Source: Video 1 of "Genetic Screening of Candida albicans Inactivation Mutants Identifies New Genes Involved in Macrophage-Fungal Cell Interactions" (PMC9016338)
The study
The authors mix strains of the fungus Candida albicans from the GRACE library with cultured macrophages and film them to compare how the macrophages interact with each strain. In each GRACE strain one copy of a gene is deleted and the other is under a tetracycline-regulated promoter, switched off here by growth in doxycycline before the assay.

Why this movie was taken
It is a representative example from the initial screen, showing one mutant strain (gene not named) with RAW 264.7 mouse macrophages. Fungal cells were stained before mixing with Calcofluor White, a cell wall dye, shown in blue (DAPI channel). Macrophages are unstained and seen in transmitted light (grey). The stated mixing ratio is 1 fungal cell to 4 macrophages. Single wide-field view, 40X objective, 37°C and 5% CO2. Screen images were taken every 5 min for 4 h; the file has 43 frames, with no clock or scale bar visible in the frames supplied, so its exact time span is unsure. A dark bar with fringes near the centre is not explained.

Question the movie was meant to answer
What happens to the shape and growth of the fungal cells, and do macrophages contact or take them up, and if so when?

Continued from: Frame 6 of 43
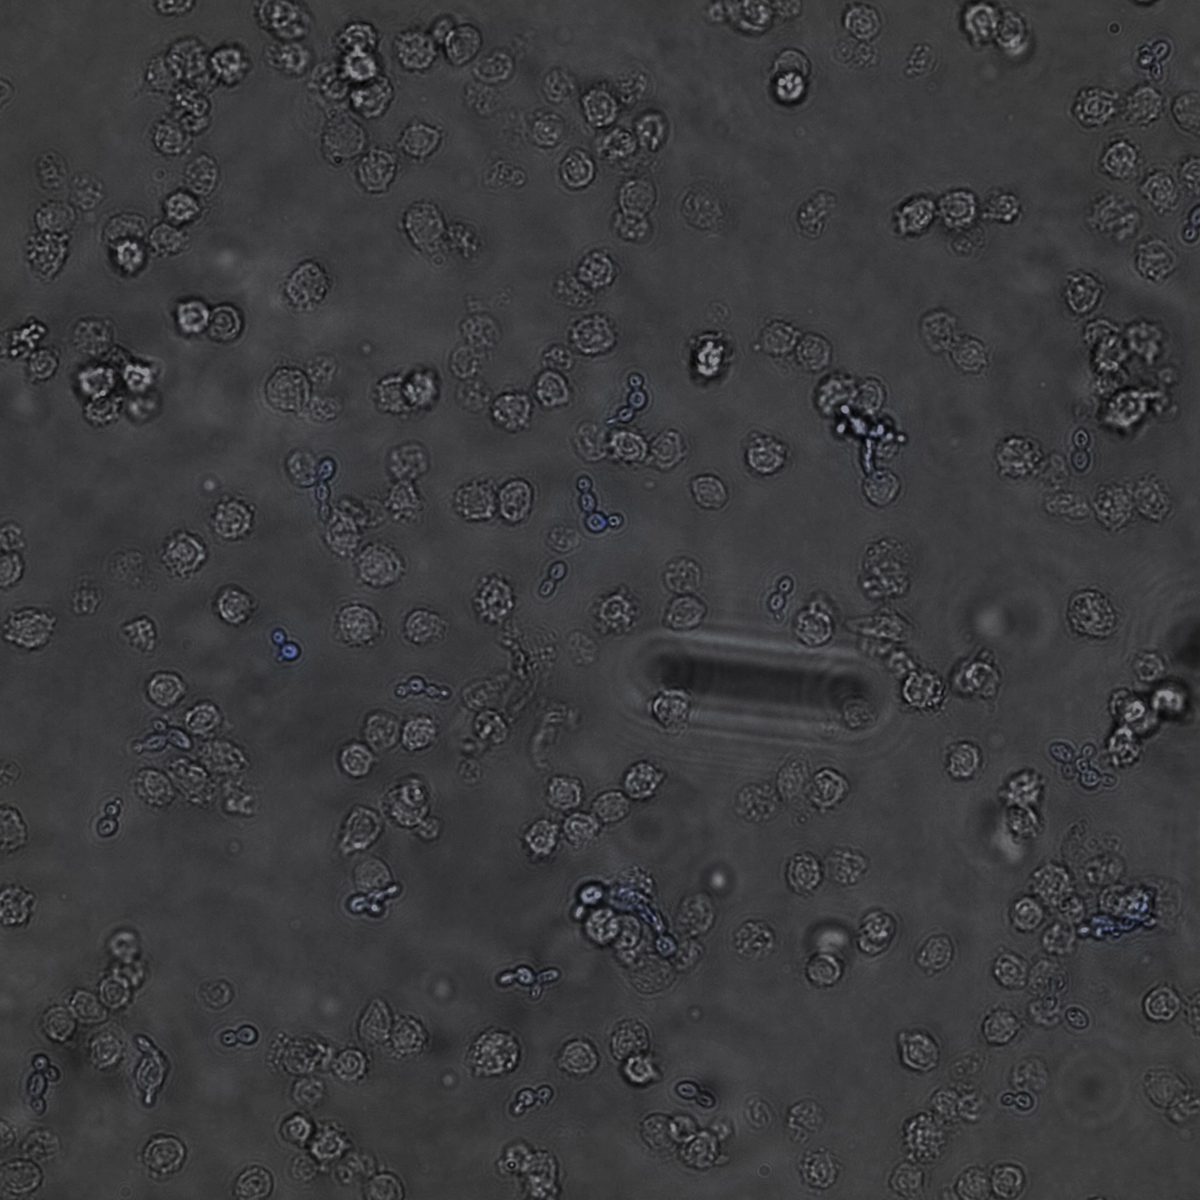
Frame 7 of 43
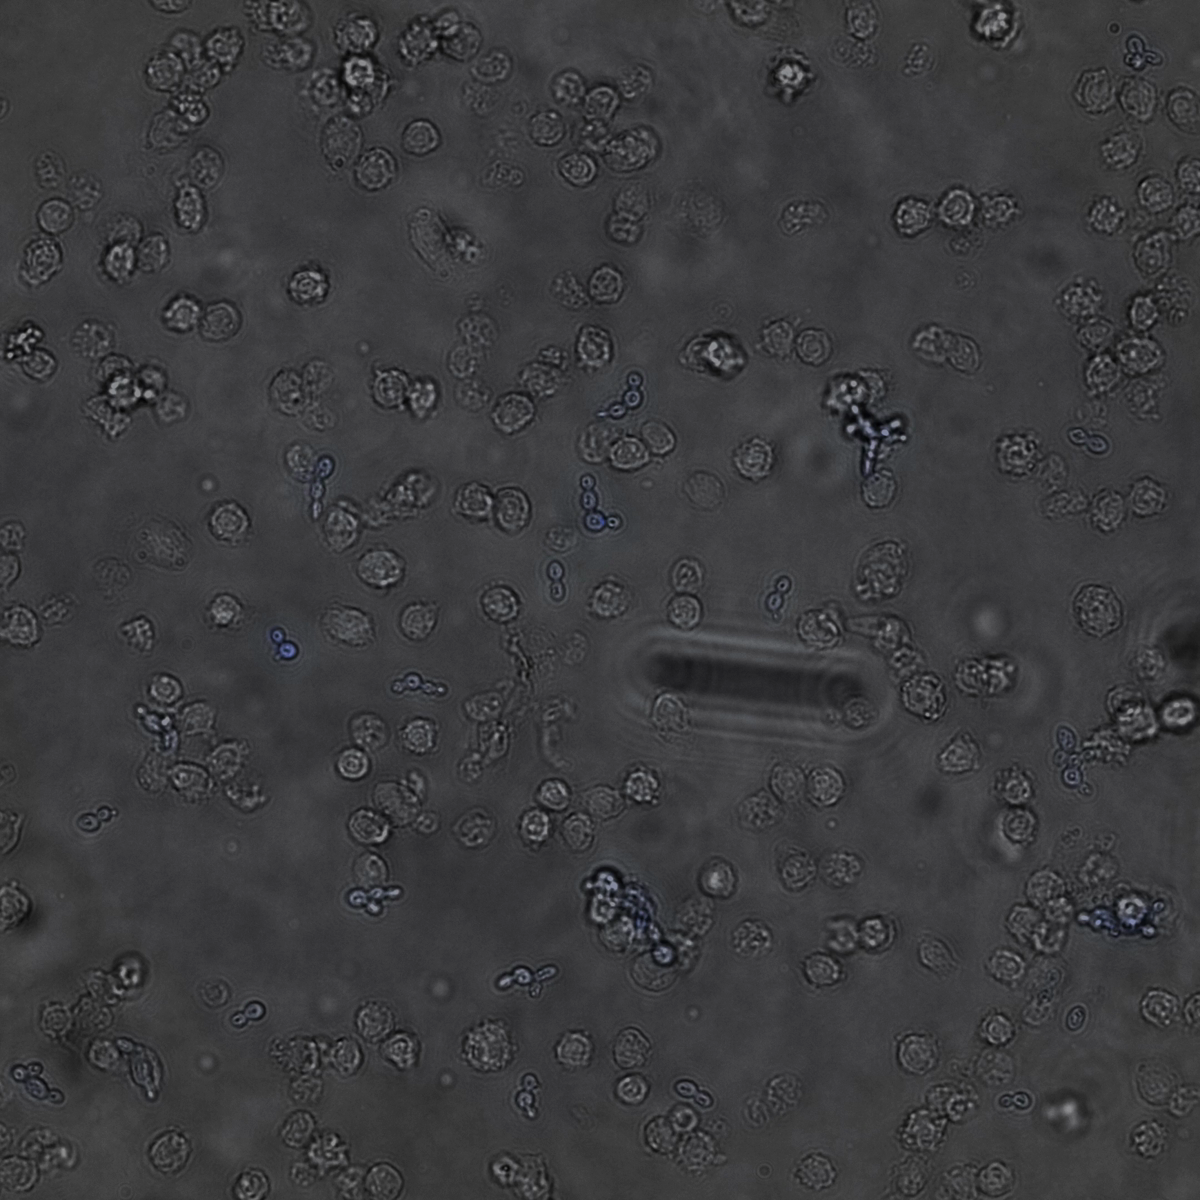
The spindle-shaped macrophage near the lower-left corner keeps its shape and its stained *Candida* chain for a second frame, with a fungal tip still showing at each end. A round neighbour now touches the upper tip, so two phagocytes are in contact with one chain. That persistence strengthens the case for adhesion and wrapping, since earlier chance overlaps mostly broke within a frame.

Elsewhere contact stays reversible. The macrophage below the upright mid-left chain has rounded and begun to draw away from its lower tip, so its earlier lengthening did not become capture; the upper macrophage still holds its place. The two-cell yeast below the far-right chain remains partly under its macrophage. The long lower-centre chain remains crowded by macrophages with its upper end bunched more tightly, which could be pulling or overlap.

Some macrophages are beginning to spread: one at left has gone from a round, granular cell to a broad, pale one, and another near the upper left has become long and thin, probably through actin-driven adhesion. Most others remain round. Free fungi turn without clear new buds or hyphae.

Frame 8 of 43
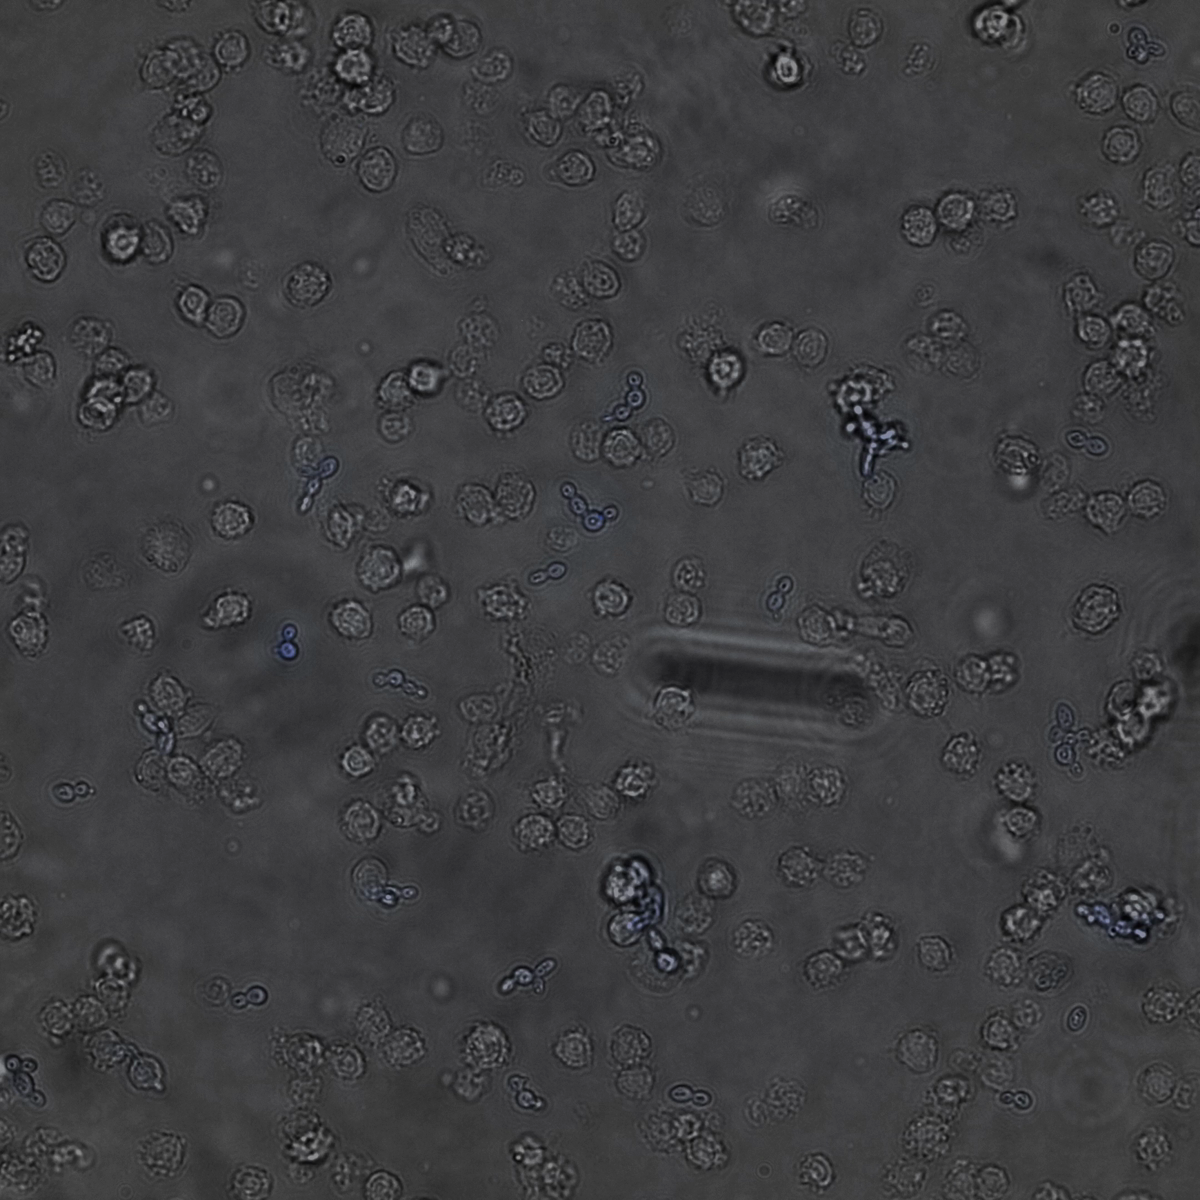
Two macrophages now share the *Candida* chain near the lower-left corner. The neighbour that touched its upper tip has moved over it, while the first phagocyte has shortened into a rounder cell around the middle and lower part, with the lower tip still protruding. Calcofluor runs unbroken from one macrophage to the other, so the chain is held at both ends and neither cell has enclosed it.

Uptake of a smaller target has gone further. Both cells of the two-cell yeast below the far-right chain now lie within the outline of the macrophage that first covered one of them, which fits engulfment, although the wide-field view cannot exclude that they lie above or below it.

A third macrophage, left of the lower-centre chain, has moved down onto a branched cluster that it only bordered before. It is now teardrop-shaped and covers one end while the other cells project free, which fits the start of engulfment from one tip, or simple overlap. At far right, the bright macrophage stays against the long chain.

The free four-cell group near the centre turns with the same cell count, so no new bud or hypha is evident.

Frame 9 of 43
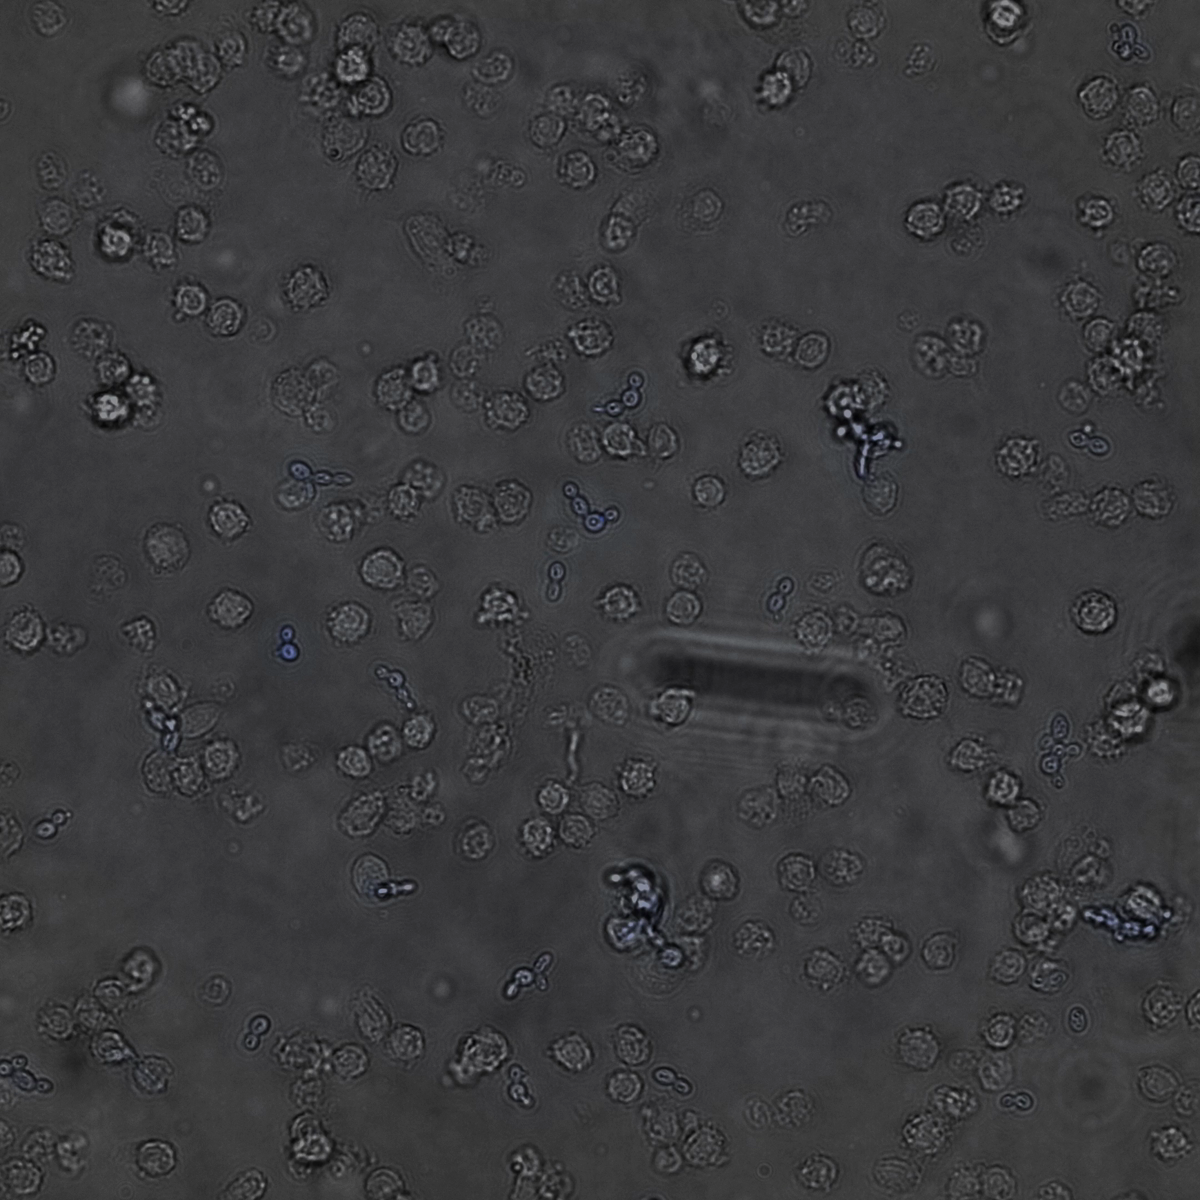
The macrophages are keeping their fungal contacts, and one small target looks taken up. The two cells of the yeast below the far-right chain, free a few frames ago, now show as paired oval bodies inside a macrophage's outline and have turned with it. Their Calcofluor marks them as the original pair, and their persistence inside a rounded phagocyte makes this the best candidate for complete engulfment so far. In other work, macrophages take up yeast faster than long hyphae (PMC3305454).

Near the lower-left corner, the longer chain still bridges two macrophages, now drawn into a dumbbell with a stained fungal link between them. The teardrop-shaped macrophage left of the lower-centre chain still covers one end of its *Candida* cluster, with the other end projecting free. That persistence favours adhesion over a chance overlap, but the fungus has not clearly moved deeper.

The upright mid-left chain has swung sideways with its broad end against a macrophage, so that contact probably acts as a pivot. More stained cells show at the upper end of the lower-centre chain, probably because the chain and overlying macrophages shifted. Free fungi reorient without clear new buds or hyphae.

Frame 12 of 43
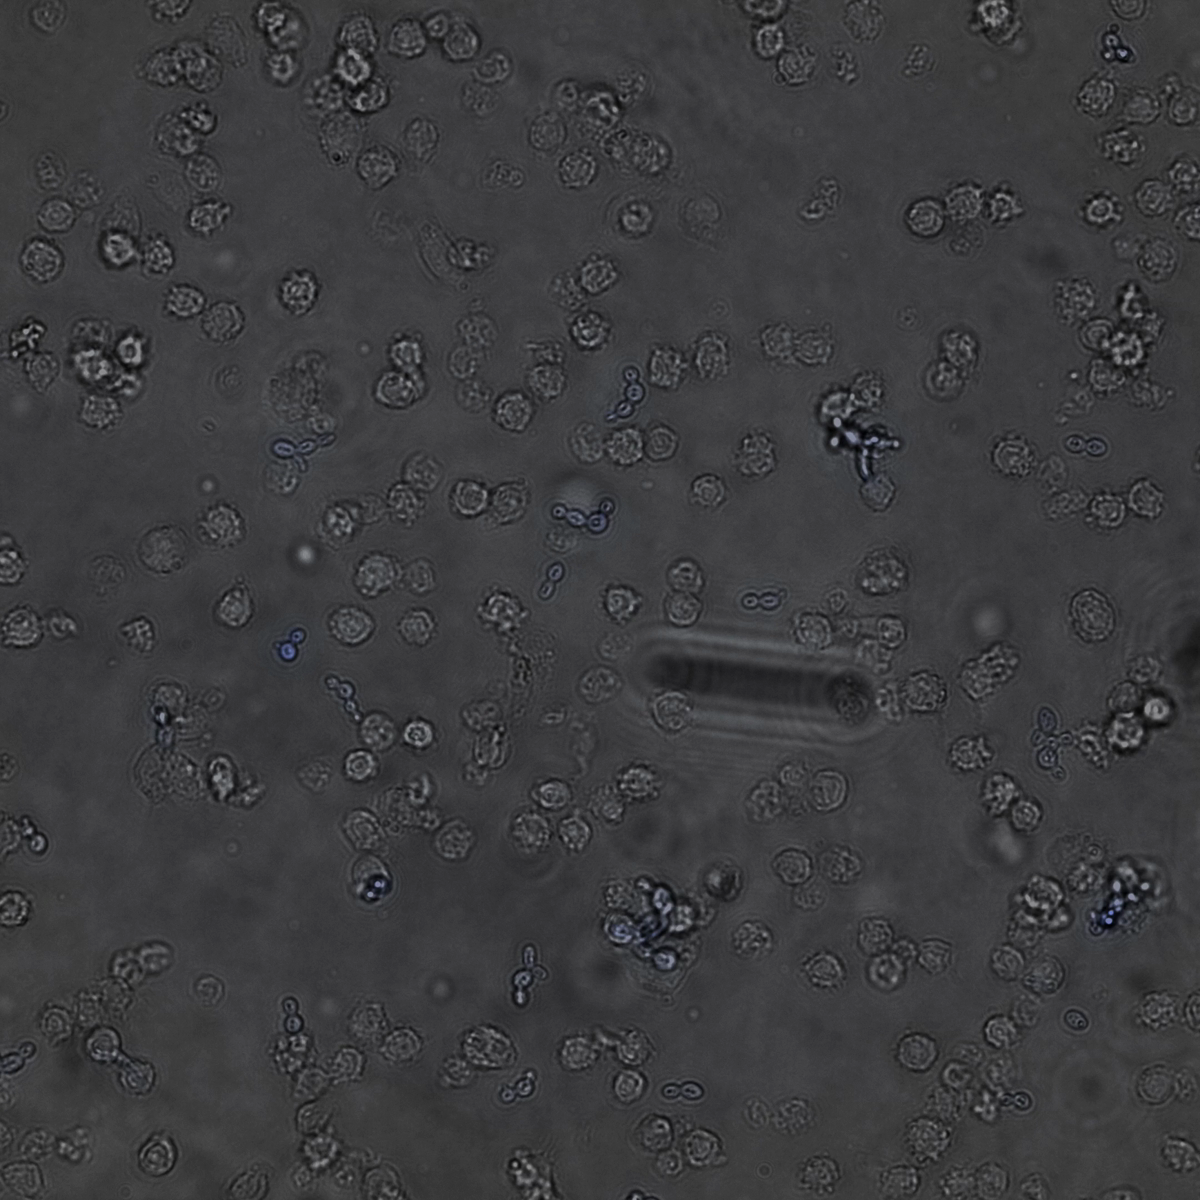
The macrophages hold their captured fungi while some chains tilt and bend under them. The two-cell yeast taken up below the far-right chain stays inside its macrophage, now against the rim, which supports true engulfment. The chain near the lower-left corner still joins two macrophages as a stained link, so neither has swallowed it.

Left of the lower-centre chain, the *Candida* cluster that had been gripped by one end now sits as a compact group largely within the macrophage's outline. Its free end shortened as the cells became bright and end-on, so tilting explains much of the change; membrane may also have advanced, but complete uptake is not shown.

The lower-centre chain is being bent into a zigzag among several macrophages. At far right, the long chain has turned and bunched against a bright, irregular macrophage, which suggests pulling, though much of it remains exposed. The branched cluster at mid-left also projects less from its macrophage partners, another possible uptake. In other work, macrophages including RAW 264.7 fold fungal filaments, often at septa (PMC8053999).

Free fungi keep their budding form, with no convincing hypha, so capture is currently outpacing visible fungal growth.

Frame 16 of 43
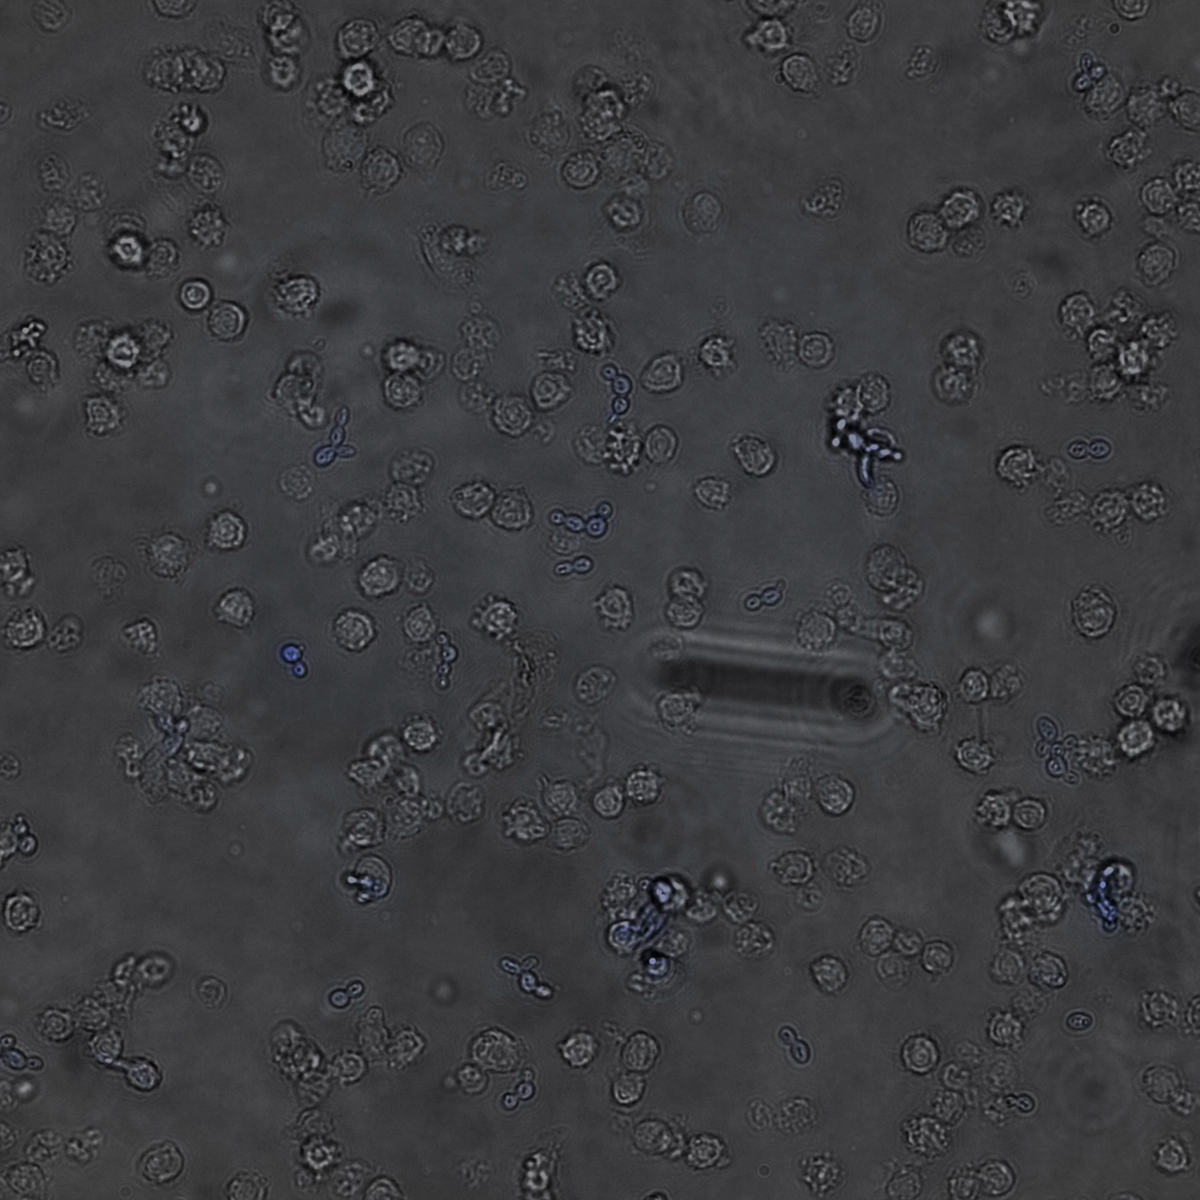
The macrophages are folding fungal chains, and one chain now seems to come apart. At lower centre, a narrow stained link still joins the lowest cell to the main chain early in this interval; by its end the link is gone and that cell, with a small tip, lies apart under its own macrophage. Pulling by separate phagocytes could snap a cell junction; in other work, folded filaments fracture at septa (PMC8053999). Tilting could hide the link. At far right, the *Candida* chain bunches and then curves along a smooth-edged macrophage, as expected if actin-driven membrane bends it to fit. At mid-left, more macrophages crowd the branched cluster.

At upper right, a small branched group meets a macrophage and stays attached. The cluster left of the lower-centre chain again reaches one side of its macrophage and slightly beyond, so it is not fully enclosed.

At lower left, a two-cell group comes away from its macrophage. It and two other free groups drift the same way, probably carried by fluid while neighbouring fungi stay put. A thin tether now spans two macrophages right of the bar, perhaps a membrane thread left from contact.

Free fungi show no clear new buds or hyphae. In the study's wild-type movie, most yeast carry germ tubes by this frame number, so this mutant may filament poorly.

